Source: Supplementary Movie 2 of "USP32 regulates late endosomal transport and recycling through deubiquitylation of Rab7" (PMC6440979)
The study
The authors work with cultured human cells and ask what USP32, an enzyme that removes ubiquitin from proteins (a deubiquitylating enzyme), does in the endosomal system. They use knockdown, expression of tagged proteins, biochemistry, and fixed and live microscopy.

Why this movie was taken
It is part of the basic description of where USP32 is found in living cells. It is a zoom-in from Supplementary Movie 1, a live confocal time-lapse of MelJuSo (human melanoma) cells that ectopically express USP32-GFP. No knockdown is described for this movie. Green is USP32-GFP; magenta is Lysotracker DeepRed, a dye that marks acidified organelles. There is one panel with the two colours overlaid. The parent movie was taken at 5 s per frame; this file has 50 frames, so about 4 min if no frames were dropped. No clock is visible in the frames supplied. A white bar is seen in the first frame; the parent movie's scale bar is 10 µm, but the length is not stated for this zoom.

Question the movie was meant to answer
Where is USP32-GFP over time, how does it move, and what is its spatial relation, if any, to the acidified organelles?

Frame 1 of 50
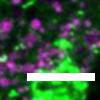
In this melanoma cell, USP32-GFP is concentrated on membranes, over a fainter haze in the cytosol. One pool is a large, folded mass of joined lobes with dark gaps, at least 8 µm wide and pressed against the nucleus, which excludes the protein; it is most probably the Golgi/trans-Golgi region, although no Golgi marker is present to confirm it. The other is a scatter of small puncta and short rods in the surrounding cytoplasm, probably transport carriers or endosomes. USP32 ends in a lipid-modification (prenylation) motif (PMC10485055), which would explain how a deubiquitylating enzyme is held on membranes.

The LysoTracker dye is a weak base that becomes trapped where proton pumps have acidified the lumen, so it reports late endosomes and lysosomes as rounded spots, many of them crowded beside the USP32 mass. In human cells generally, tubules and vesicles return cargo from endosomes to the Golgi, and ubiquitin on trafficking proteins helps control this traffic; at the trans-Golgi network, for instance, USP32 deubiquitylates the protease furin (PMC11425283).

At this moment the two signals are largely separate. A few USP32 puncta touch acidified organelles, and some pale spots contain both signals, which could mean shared membrane, neighbours closer than the microscope resolves, or signal leaking between the channels. A single frame cannot show movement or enzyme activity.

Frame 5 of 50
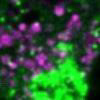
USP32 occupies a steady membrane mass and a much faster traffic of carriers around it. Over about 20 s the mass stays in place and only its lobes and gaps reshape, as expected of a Golgi-like compartment. A thin USP32-bearing tubule briefly reaches from its shoulder into the cytoplasm, and a curved one lies beside its flank soon afterwards. Each is seen for only about one frame, so whether they export, return or merely pass cannot be told. Most small puncta relocate too far in 5 s to follow, probably through motor-driven runs along microtubules or movement out of focus.

The larger acidified organelles move less. One holds its place throughout, gaining a USP32 spot at its rim only at the end; another has such a spot for a single frame. Beside a third, an elongated USP32 element stays for at least 10 s. This suggests mostly brief encounters with some longer associations, rather than USP32 coating lysosomes, though chance overlap remains possible.

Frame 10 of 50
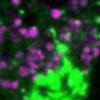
USP32-bearing membrane repeatedly extends from one site, the knob at the tip of the large Golgi-like mass. A thin process rises there about 10 s into this interval, fades, reappears as a rod separated from the knob, and ends as a longer, bent tubule that looks continuous with it. A tubule pulled out by a microtubule motor would behave this way, but an incoming carrier docking at the knob, or a tubule tilting through the focal plane, fits as well. The knob's neck also thins and thickens, and the mass's gaps reshape.

Not all small carriers are fast: one USP32 punctum without LysoTracker stays near one spot throughout, perhaps tethered or awaiting a motor.

The larger acidified organelles drift slowly, and two come to lie side by side without visibly fusing. USP32 spots again appear at their edges and shift within a frame or two, and the longer-lasting pair noted earlier no longer holds together. This favours transient contact or chance proximity over stable residence on lysosomes.

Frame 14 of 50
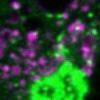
The knob at the tip of the Golgi-like mass separates optically from it, then shrinks. Its neck is only faintly visible, and by the end dim patches remain where the compact knob was. Its membrane may be fragmenting into carriers, but movement out of the focal plane would look similar. A USP32-bearing tubule disappears, returns as a hook, then a rod, and finally a shorter element leaning the other way, so this remains an active site for tubules or passing carriers. The mass itself becomes smoother, its lobes closing around rounded gaps.

One acidified organelle keeps a USP32-positive cap on the same side for about 20 s while shifting slightly, so my earlier emphasis on brief contact was too strong: some associations last, perhaps as a membrane domain or a tethered endosome. Elsewhere contacts still change quickly. A large acidified organelle gains a short extension with mixed signal, then is no longer seen at its site, while its neighbour's edge spot disappears before a strong overlap appears within it. Stacked membranes could produce that overlap.

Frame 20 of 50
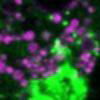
The membrane at the tip of the Golgi-like mass rebuilds instead of dispersing. Within about 10 s the dim patches become looped, USP32-bearing strands, and by the end they form a bright cluster joined to the tip by a curved stalk. My suggestion that the knob was fragmenting into carriers is therefore weakened; a tubular network that flexes and moves in and out of focus fits better. Parts of the cluster also carry LysoTracker signal, so acidified vesicles probably lie among the tubules, though a shared compartment is possible.

The lasting USP32 cap first becomes a short rod pointing away from its organelle and is gone by 10 s, as a departing carrier or tubule would be; the organelle stays in place and acidified, so the cap was separable from it. The acidified organelle that had dropped out of view returns within 5 s at nearly the same site, so its absence was probably an excursion out of focus. It then stays for about 25 s while USP32 spots appear on one side, vanish, then appear on the other, as expected of passing carriers. The strong overlap seen earlier also fades, and acidified organelles crowd more densely between the tip and the nucleus.

At the end, a thin LysoTracker-positive bridge runs from the formerly capped organelle to a neighbour, perhaps a tubule or small aligned vesicles; fusion is not shown.

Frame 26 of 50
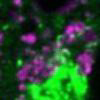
The tubular network at the Golgi-like tip keeps remodelling every few seconds while the main mass stays in place. The USP32-bearing cluster opens into two prongs, stretches into oblique strands, dims to a smaller patch, and ends as curved elements close to the tip with a separate hook beyond them. This supports a flexible network better than one steadily growing tubule, though focus shifts and passing carriers probably contribute. USP32 carriers elsewhere still change too fast to track; one beaded or tubular element is seen for a single frame.

The LysoTracker bridge is gone within 5 s and its two acidified organelles remain apart, which argues against lasting fusion. The large organelle that carried side spots loses them, stays acidified for about 10 s, then is missing in the next frame, through rapid transport, defocus or loss of acidity. Its persistence without the spots again suggests that USP32 contact is separable from acidification. Nearby acidified organelles regroup into a tighter cluster, with USP32 mostly at its edges.

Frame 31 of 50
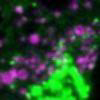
The Golgi-like mass rebuilds a compact knob at its tip. The hook and loose strands beyond the tip first become a rod and then fade, while USP32-rich membrane fills in at their base, sharpens into a pointed projection and broadens into a knob, all within about 15 s. Tubules probably retract into or gather at the tip, though tilting into focus would look similar. Meanwhile the right arm of the mass slims into a straight band beside a lengthening gap, so its lobes are remodelling too.

Acidified organelles behave independently. The isolated one is the organelle that earlier wore the USP32 cap; it meets a USP32 spot for one frame, loses its LysoTracker-positive tail and rounds up in place. A faint spot then lies beside it, so a small vesicle may have separated or merely been a neighbour. In the last 5 s a group of acidified organelles that had lingered farther out in the cytoplasm runs inward by about 2 µm and comes to rest against another near the mass's left base, without visible USP32 coating. A jump of that size toward the nucleus suggests motor transport, probably by dynein; fusion is not shown. USP32-positive spots persist just below the upper-right acidified pair, even as that pair rearranges, supporting some longer-lived proximity alongside the brief contacts elsewhere.

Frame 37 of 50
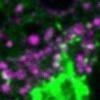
USP32-bearing tubules now link, at least optically, the Golgi-like tip with neighbouring acidified organelles. The compact knob lasts only about 5 s before sharpening, and the tip ends as a narrow stalk. Beyond it, a strand forms near the upper-right acidified group, breaks up, returns as an arc for one frame, then becomes separate spots. Repeated tubule extension and breakage would explain this, as would strands tilting through focus; the direction of transport remains unknown.

Near the mass's left base, the newly arrived acidified bodies resolve into separate rounded organelles, arguing against fusion. A USP32 rod appears beside one, gives way to scattered puncta and a compact spot, then an elongated element meets the same organelle for at least 10 s, ending as a bent tail with overlap at its edge. This could be a tubule from the organelle or a docked carrier. The isolated acidified organelle stays put without USP32 for the whole 30 s. Because this same organelle carried a USP32 cap earlier, its bare spell shows that contact is intermittent, not that some organelles are excluded from it.

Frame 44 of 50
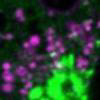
The Golgi-like mass remodels from a continuous ribbon toward separate lobes. Its left lobe, joined to the centre at first, narrows at its link and ends rounded behind a dark gap, although a connection may persist out of focus. The thin apical stalk thickens within 5 s, hooks sideways about 25 s into the interval, then ends as two prongs above a dim neck. Flexing, branching membrane still fits best, but tilting through focus is not excluded.

Beside the stalk, USP32 spots with LysoTracker signal form a short chain toward acidified organelles, and the hooked tip meets it before separate spots remain. This could be tubule contact followed by breakage, or carriers gathering; transfer is not shown.

Near the left base, the USP32 tail is lost within 5 s. Later a cap appears on a lower acidified organelle and disappears within about 10 s, leaving the organelle acidified. The isolated acidified organelle, which once wore a cap and then went more than 30 s without USP32, has a USP32 rod beside it for one frame and is bare again, so its contacts are separate, intermittent encounters.

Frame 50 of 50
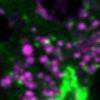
The tubular network at the Golgi-like tip draws into one stalk: its two prongs become a single spike within 5 s, which narrows and persists for about 20 s while its end bends, so some tubules last. The left lobe meets the centre again, so the earlier trend toward separate lobes looks reversible.

Beside the stalk, a patch with both signals arches toward it, separates, then resolves into adjacent USP32 and LysoTracker spots. That favours close neighbours over a shared compartment here. A second mixed spot stays near the acidified cluster for about 25 s, a longer association, whereas a USP32 rod near the left base appears only once. The isolated acidified organelle stays acidified and without USP32.

In the last step the mass, the acidified organelles and the large dark vacuole with its faint LysoTracker rim all change place. Neighbouring cells in the wider recording rearrange too, in different directions and by as much as they otherwise do over minutes, so an unrecorded pause, perhaps with refocusing, is likelier than stage movement or 5 s of biology. Overall, USP32 occupies a remodelling Golgi-like membrane and mobile carriers that meet acidified organelles, mostly briefly, without stably coating them.

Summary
USP32-GFP marks a large Golgi-like membrane mass against the nucleus, small mobile carriers and a faint cytosolic haze, while LysoTracker reports separate acidified organelles, mainly late endosomes and lysosomes. The mass remodels over seconds and, together with a neighbouring vacuole, creeps only about 1.5-2 µm in 4 min; most carriers move or leave focus within 5 s. USP32's prenylation motif (PMC10485055) probably anchors it to these membranes.

From about 20 to 45 s, tubules repeatedly appear at the mass's tip (frames 5-10). The tip knob becomes dim patches by about 65 s, then looped strands and a stalked cluster by 95 s. The strands open and shorten by 125 s, and a compact knob re-forms by 150 s. A stalk with nearby spots is present at 180 s; two prongs at 215 s merge into a spike lasting about 20 s. This fits a flexible tubular network, although tilting through focus contributes.

Acidified organelles drift, cluster and separate without demonstrated fusion; one group runs about 2 µm inward in 5 s (frames 30-31). USP32 caps and spots come and go at their edges. Before the last frame (frames 49-50) every cell examined in the wider recording rearranges at once, so minutes are probably missing there.

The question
The movie answers partly. Location is clear: USP32-GFP is concentrated on the Golgi-like mass and puncta, largely separate from LysoTracker (frames 1, 10, 26, 37, 49). Movement is clear in kind, with a slowly drifting, remodelling mass and fast carriers, but 5 s sampling prevents reliable tracking or assigning direction to the carriers. The spatial relation is mostly adjacency: contacts usually last one or two frames, but a cap persists for 15-20 s (frames 11-14) before disappearing, and a mixed spot lasts about 25 s (frames 44-49). Crowding explains much of the pairing: in the wider recording about a third of perinuclear USP32 spots lie within 0.7 µm of an acidified organelle, and the fraction is the same when the two signals are taken 5 s apart (32% and 33%); a small excess remains only within 0.3 µm (12% against 7%). Small overlaps could be shared membrane, unresolved neighbours or signal leakage. In separate control cells of this study, TGN46-GFP marks a mass of similar form and place beside the nucleus, supporting the trans-Golgi reading, but no marker was imaged in this cell. One overexpressing cell cannot show endogenous distribution, activity or cargo transfer.

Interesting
1. Tubules recur at one tip of the Golgi-like mass (frames 10, 20, 26, 37, 49), which may be a preferred exit or docking site. Recurrence is fairly certain, attachment less so. Fast volumetric imaging with TGN46 and microtubule markers, then nocodazole, would test this.

2. USP32 caps can leave acidified organelles that keep their LysoTracker signal (frames 14-20, 42-44). One cap becomes a rod pointing away before it is lost (frame 15), so a carrier or tubule may depart; a membrane domain may instead disperse. Acidification apparently does not require continuous visible contact. I am moderately sure of the loss, unsure of the mechanism. Super-resolution imaging with Rab7, LAMP1 and retromer markers would distinguish these; catalytically inactive USP32 would test whether activity changes contact duration.

3. A single acidified organelle can be followed for 240 s (frames 1-49): it meets a USP32 spot (frame 5), wears a cap (frames 11-14), meets another spot (frame 27) and a rod (frame 38), and is bare and acidified for long spells between. I am fairly sure it is one organelle and that contact is intermittent, unsure whether any contact is functional rather than chance. Faster imaging of a cargo such as the mannose-6-phosphate receptor, with contact rates compared against randomised positions, would test this.

